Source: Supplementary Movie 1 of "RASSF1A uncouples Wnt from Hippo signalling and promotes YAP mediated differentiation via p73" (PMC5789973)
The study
The authors work with mouse embryonic stem cells (ESC), induced pluripotent stem cells and early mouse embryos, and test what the tumour suppressor RASSF1A and the Hippo pathway effector YAP do in pluripotency and differentiation.

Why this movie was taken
It is part of the basic description of the differentiation culture. A pool of E14Tg2a mouse ESC was cultured without LIF, the factor used to keep them undifferentiated, to let them differentiate; such cells were then compared with cells kept in LIF. No knockdown or overexpression is mentioned for this movie. It is a single greyscale view that looks like transmitted light, with no fluorescent marker and no labels in the frames seen. The day of culture, frame interval, playback speed and scale are not stated; LIF-free cultures in the paper ran 4 to 20 days. The file has 88 frames, only about 35 distinct, so many are repeats.

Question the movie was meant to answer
What do the cells in this LIF-free culture look like, do any of them move, and if so where and in what pattern over time?

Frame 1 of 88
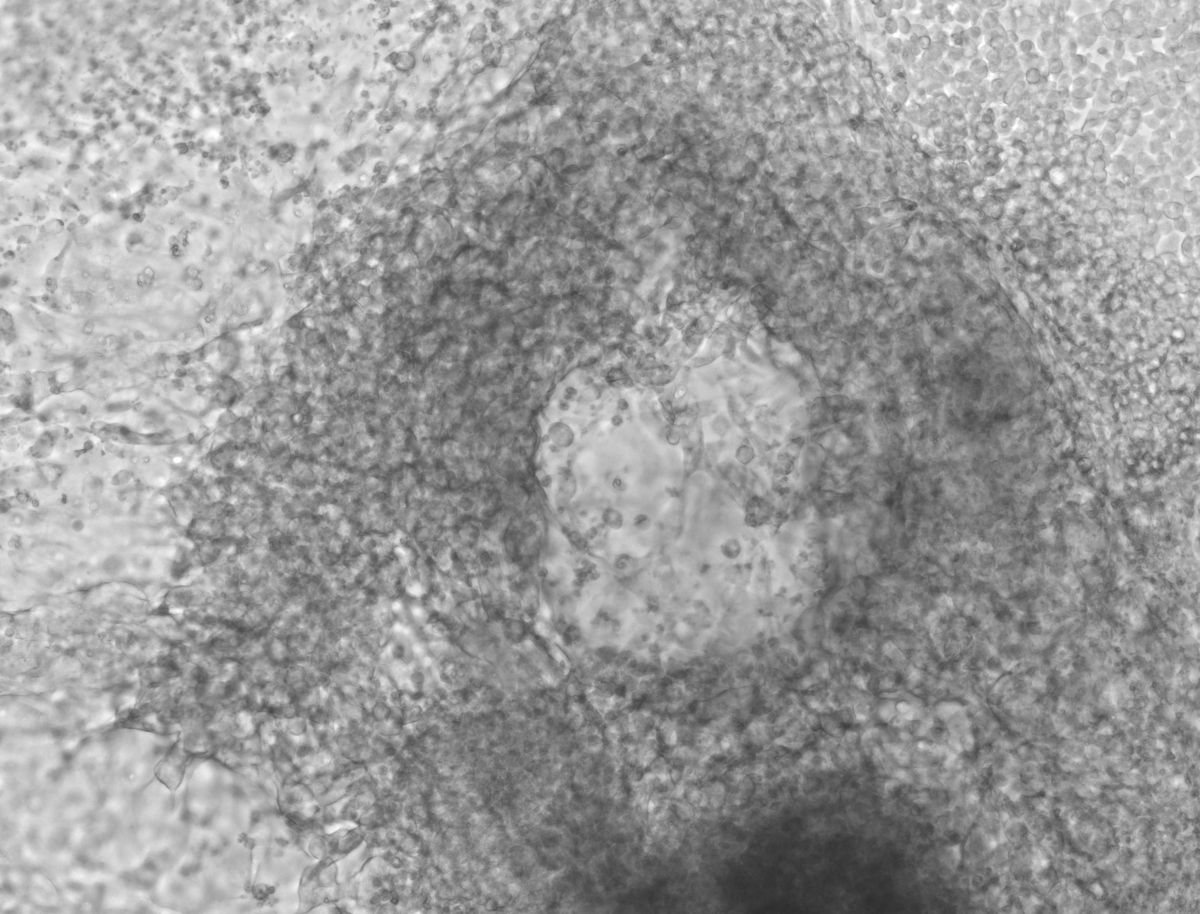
Without LIF, these mouse ESC have lost the signal that, through STAT3, helps sustain the pluripotency network, so they can leave self-renewal and take on germ-layer fates. In the embryo and in embryoid bodies, Hippo signalling, with RASSF1A upstream and YAP as its transcriptional effector, influences such choices; this unperturbed culture shows what differentiation alone produces.

The culture is already heterogeneous and well past compact, uniform ESC colonies. Cells have piled into a thick, multilayered mass, darkest where the tissue is deepest and blocks most light, and it encircles a thin clearing holding sparse, flat cells and small round bodies, probably dead or detached cells. On one flank, thinly spread cells with long processes border the mass, suggesting a mesenchymal or stromal-like outgrowth; on the opposite side, small rounded cells pack into a cobblestone-like field. Elongated cells align along parts of the mass's margin, as if under tension or guided by its edge. Without markers, none of these lineages can be assigned.

A single frame cannot show motion. In other LIF-free cultures, mesoderm can yield cardiomyocytes that contract rhythmically, so the test is whether any displacement here is local and repeatedly reversed, as in beating, or slow and directional, as in migration.

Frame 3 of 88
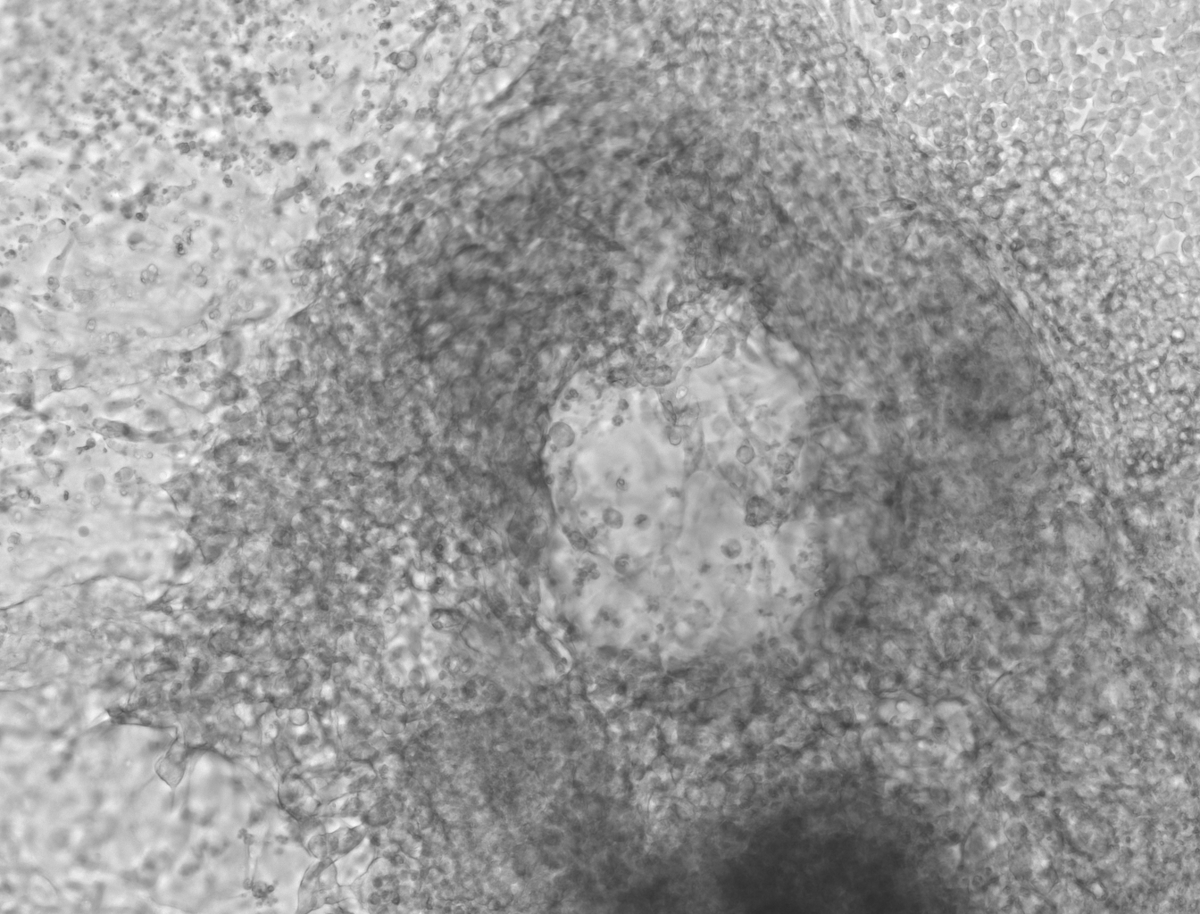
The upper part of one flank is now shortening as a connected sheet, which suggests that cells there generate force together. On the side next to the spread, stromal-like cells, tissue slides along the ring toward its arch and bulges a little into the clearing, while tissue of the arch moves the opposite way to meet it. The span between the two loses about 4 to 5% of its length, so this is local shortening rather than one piece of tissue being carried along. Lower in the same flank the change is opposite: the pointed cell at the outer margin moves outward and the tissue behind it lengthens, so this part may be letting go rather than pushing.

The opposite flank, the cobblestone-like field and the small bodies in the clearing barely move, so stage drift or refocusing of the whole field is unlikely. Neighbours moving together also argues against individual migration. Actomyosin shortening, passed through cell junctions and matrix, probably drives this, and cardiomyocyte-like cells are a candidate source. No reversal of the upper flank has been seen, so beating remains unproven.

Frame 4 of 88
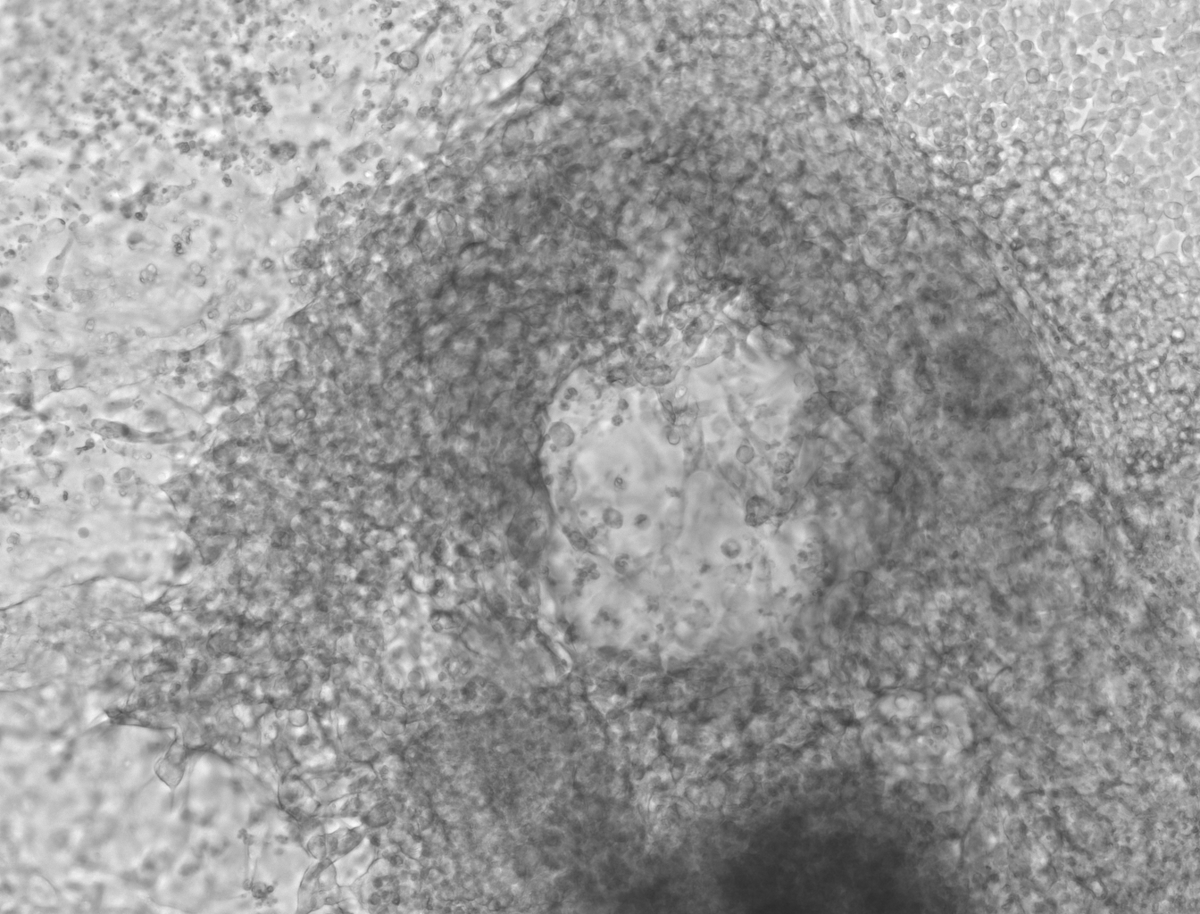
Shortening has now crossed the arch, and the flank that was nearly still before is being hauled toward it. Tissue between the clearing and the cobblestone-like field slides mainly along the ring: the dense patch deep in this flank and its upper inner wall move toward the arch, the wall by about 12 pixels, and only a little into the clearing. The arch, which had been drawn toward the stromal side, swings back toward this flank, and the span between them shortens by about 5%. The sharper folds at the corner of the clearing fit that compression. Below it, the body of this flank is stretched by 2 to 3%, so much of its travel is probably a pull from the shortening zone.

Round bodies within the clearing and the outer cobblestone-like cells stay in place, so this is local deformation. On the stromal side, the upper flank is already less compressed, and the pointed cell stays outward.

Shortening that moves from one flank across the arch fits contraction spreading around the ring, as gap-junction-coupled cardiomyocytes can do. Passive pull then extends the motion further, and without a clear return to the starting position, rhythmic beating is still unproven.

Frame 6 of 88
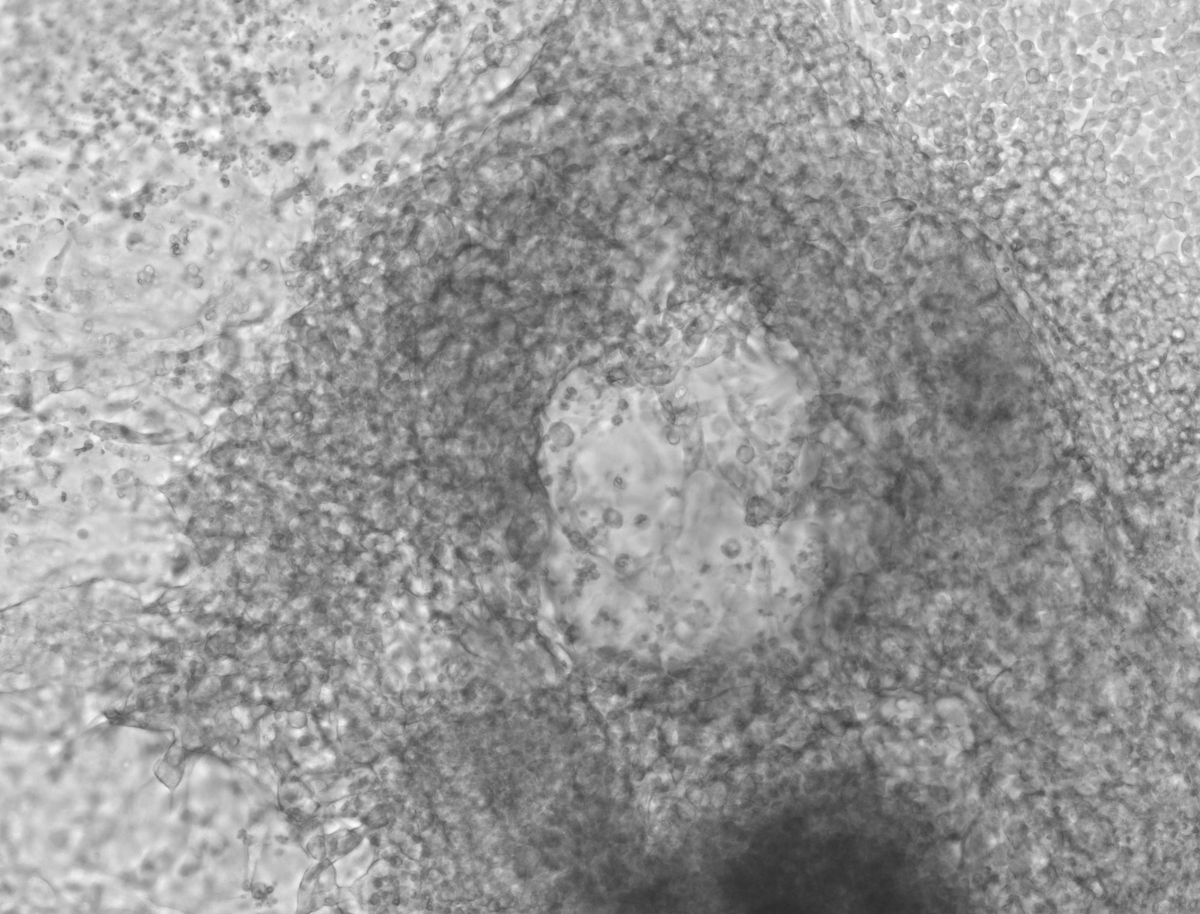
Both flanks are now relaxing, giving the first sign that the movement reverses. The flank beside the cobblestone-like field slides back along the ring, away from the arch: its dense patch and upper inner wall lose most of their displacement, and the clearing regains its width. The corner folds loosen and rounded cell outlines reappear beneath them. The lower part of this flank is slower, reaching its greatest displacement in frame 5 and still only about half recovered. Fixed bodies inside the clearing and the outer cobblestone-like cells hold their places.

The stromal side has recovered first: its upper tissue and inner wall slid back mostly in frame 5 and are now almost where they will stay, and the pointed cell settles by a small amount. Release therefore follows the same order around the ring as shortening did.

Out-and-back travel of the same tissue favours contraction and relaxation over migration. In cardiomyocytes, relaxation follows calcium clearance and release of actomyosin tension, with elastic recoil from matrix and neighbours; that is a plausible guess here. One reversal does not establish rhythm, and because the frame interval is unknown, neither the rate nor the duration of contraction can be judged.

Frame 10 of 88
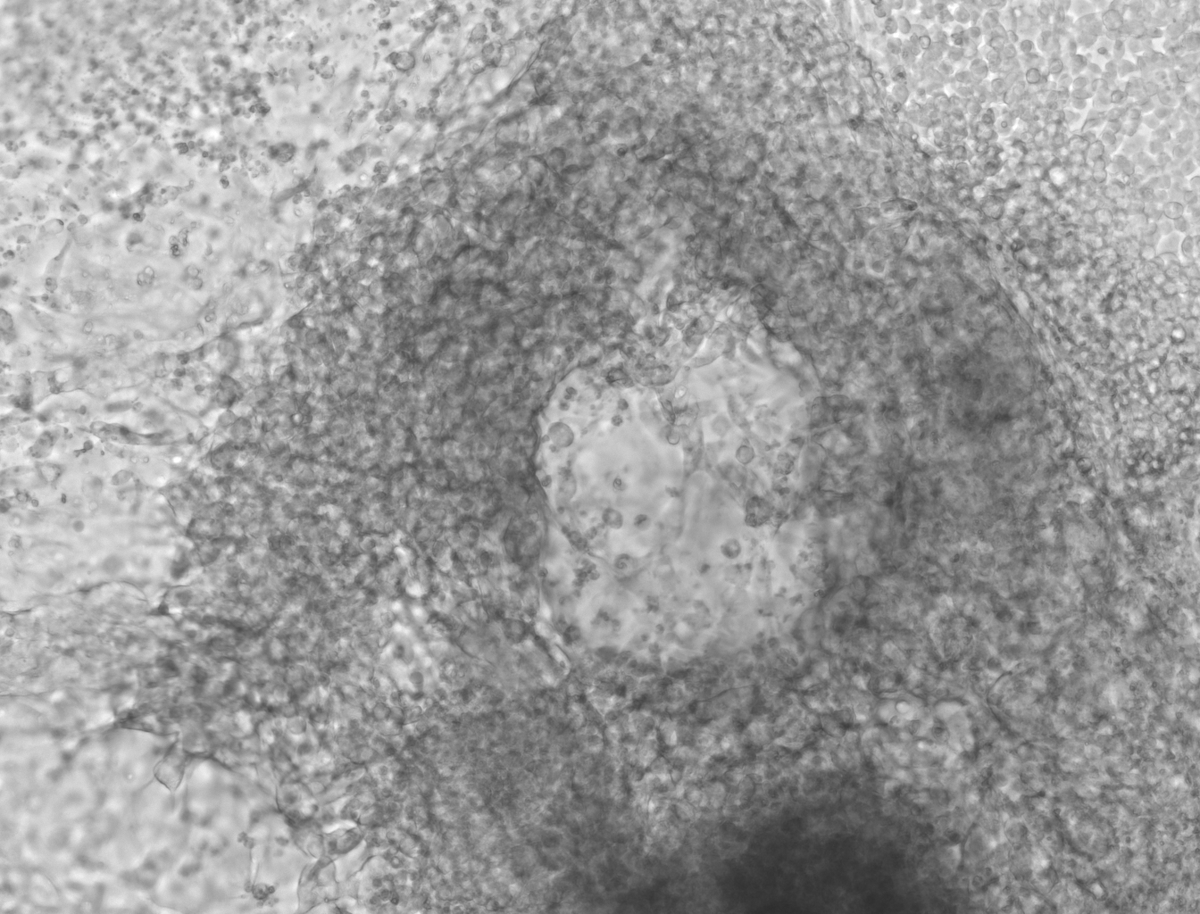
The lower stromal-side flank contracts: after a still period, it pulls together abruptly at frame 10. The pointed cell at its margin is drawn about 8 pixels into the mass while the bright, thinner patch on the other side moves to meet it, so the span between them shortens by 4 to 5%. The thin sheet just outside the margin is dragged in furthest, and cells behind the pointed cell blur and streak. The hanging cell just below moves only slightly, and most isolated stromal cells hardly at all, so a local region is shortening against anchored neighbours.

Stillness for most of the interval, then sudden shortening, looks like rest followed by contraction. It also suggests that the pointed cell's outward shift by frame 3 was this region relaxing, with frame 1 catching it already shortened. Meanwhile the opposite flank, and the upper part of this one, stay near rest, so the parts of the ring are out of phase.

Every region has now both moved and reversed, strengthening the case for cardiomyocyte-like contraction, possibly with delayed coupling or separate pacemakers. The pause is real, because frames within it are not copies of one another, but a regular rhythm remains unproven.

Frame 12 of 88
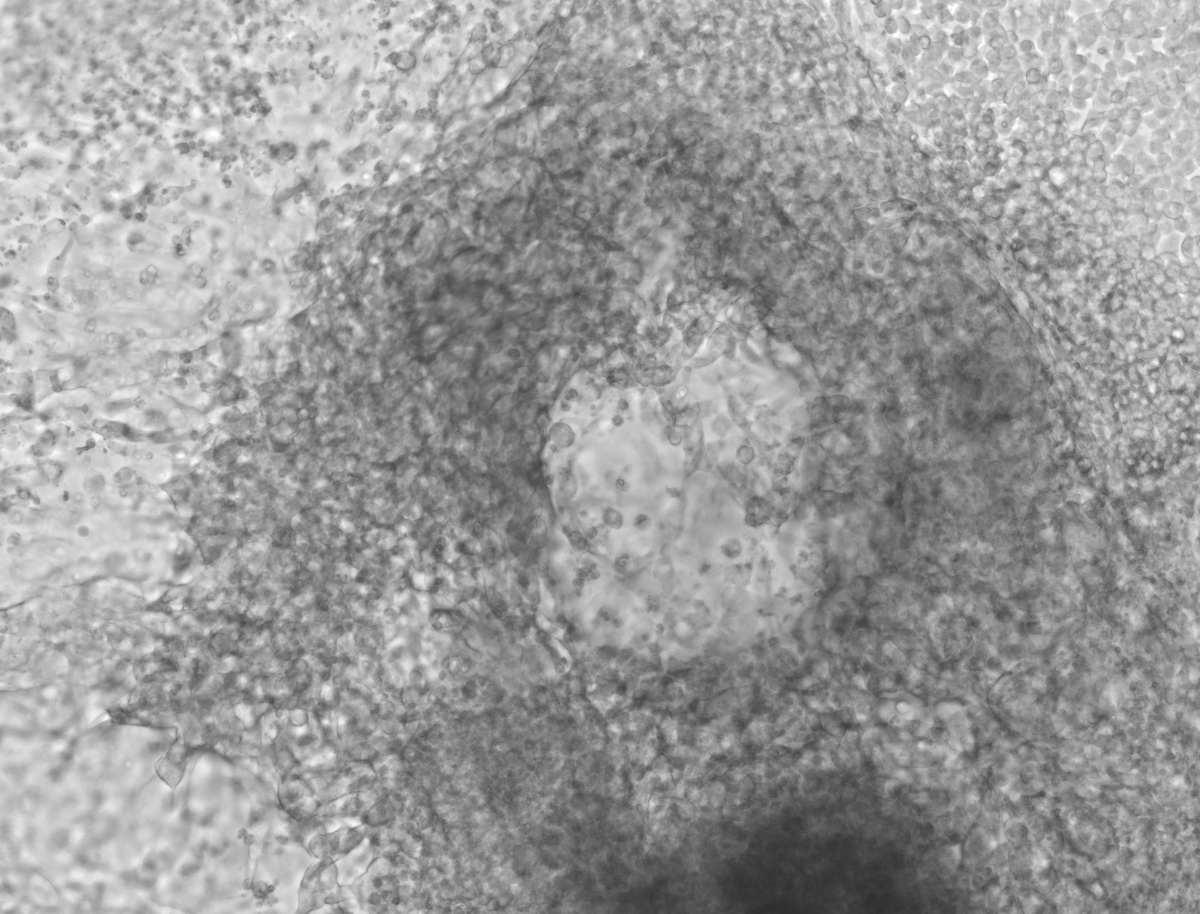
Contraction has moved up the stromal-side flank, making this the first movement in the culture to repeat. The lower flank stays pulled in through frame 11, then lengthens by frame 12 as the pointed cell moves outward. The upper flank now shortens instead: its tissue smears, its inner wall pushes into the clearing past stationary round bodies, and the arch is drawn down to meet it, closing the span between them by about 3%. In frame 11 this upper tissue had first been tugged toward the contracting lower flank, then it reversed, as expected if each region is pulled by its neighbour before shortening itself. This closely matches the frame 3 change, a recurrence that migration would hardly produce.

The opposite flank stays essentially still, and its link to the arch is slightly stretched, so it is not driving the motion.

The flank's widening is therefore two events at once: release below and shortening above. This handover suits cardiomyocyte-like cells activated in sequence, although elastic recoil below could help push the upper tissue. Repeated motion now supports beating, but regular timing and cell identity remain unproven.

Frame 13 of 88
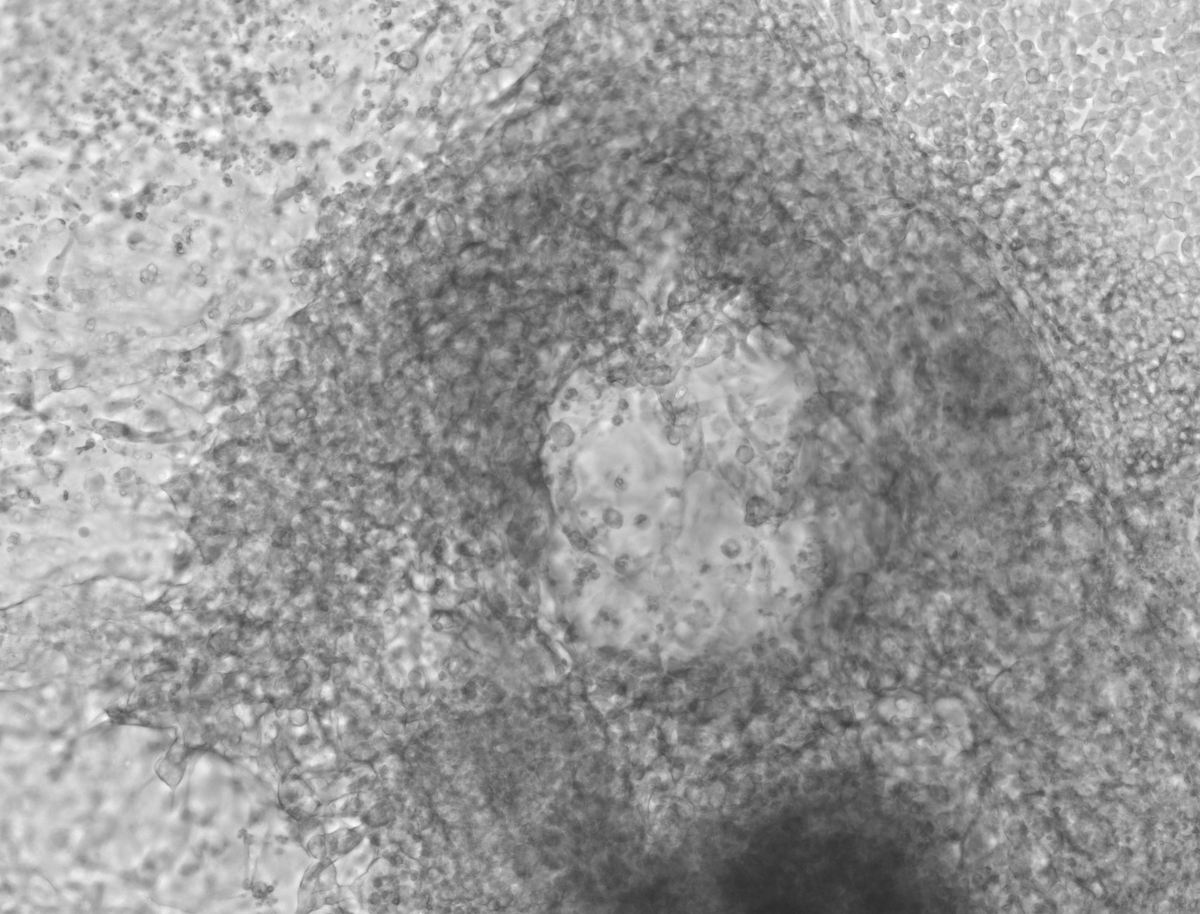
The shortening zone now spans the arch, and the flank beside the cobblestone-like field is hauled toward it again, one frame after the stromal side, repeating the order of frames 3 and 4. The dense patch and upper inner wall of this flank slide along the ring toward the arch, by about 12 pixels at the wall, with only a small inward part. Its deep tissue smears and sharp folds re-form at the corner of the clearing. The span from the arch to this flank shortens by about 5%, while the body of the flank lower down is stretched by 2 to 3%. On the stromal side, the upper flank is still moving toward the arch and remains compressed against it, although its cells look sharper. Round bodies in the clearing and the outer cobblestone-like cells stay fixed.

The same sequence with a similar short lag favours linked activity over separate pacemakers. A wave passing between gap-junction-coupled, cardiomyocyte-like cells would explain it. The stretched lower part of the far flank is probably pulled rather than contracting. Two similar sequences make beating the best explanation, but two cannot establish a regular rhythm, and with one frame separating the sides the true lag is poorly resolved.

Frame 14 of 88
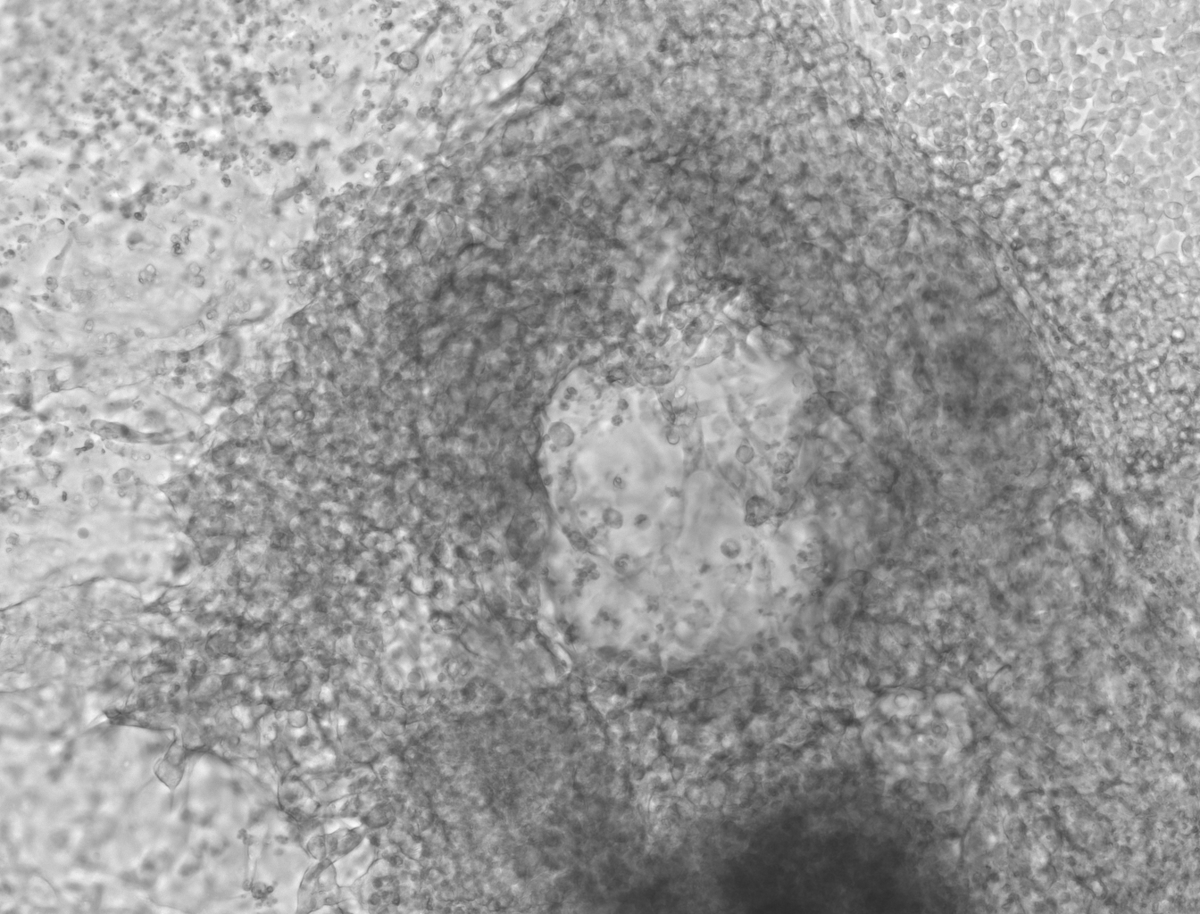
The stromal-side flank is now relaxing while the far flank reaches its greatest displacement, so the bulge of frame 12 is brief. On the stromal side, the inner wall withdraws from a round body that stays fixed in the clearing, and the upper flank slides back from the arch, recovering most of its lost length. The pointed cell hardly moves because this margin was released two frames earlier and is already close to its outward position.

Across the clearing, the link between the arch and the far flank is still about 4 to 5% short, and the corner folds stay sharp. Motion has also run further down that flank: its lower tissue roughly doubles its displacement toward the arch in this one frame, while remaining stretched lengthwise. It is probably being drawn up by the shortened tissue above.

The ring is therefore not squeezing the clearing shut all at once; one sector releases as the next holds tension, and the pull travels onward. Cardiomyocyte-like cells shortening in sequence would do this, with passive tissue carrying the motion beyond the active zone. Rhythm is still uncertain.

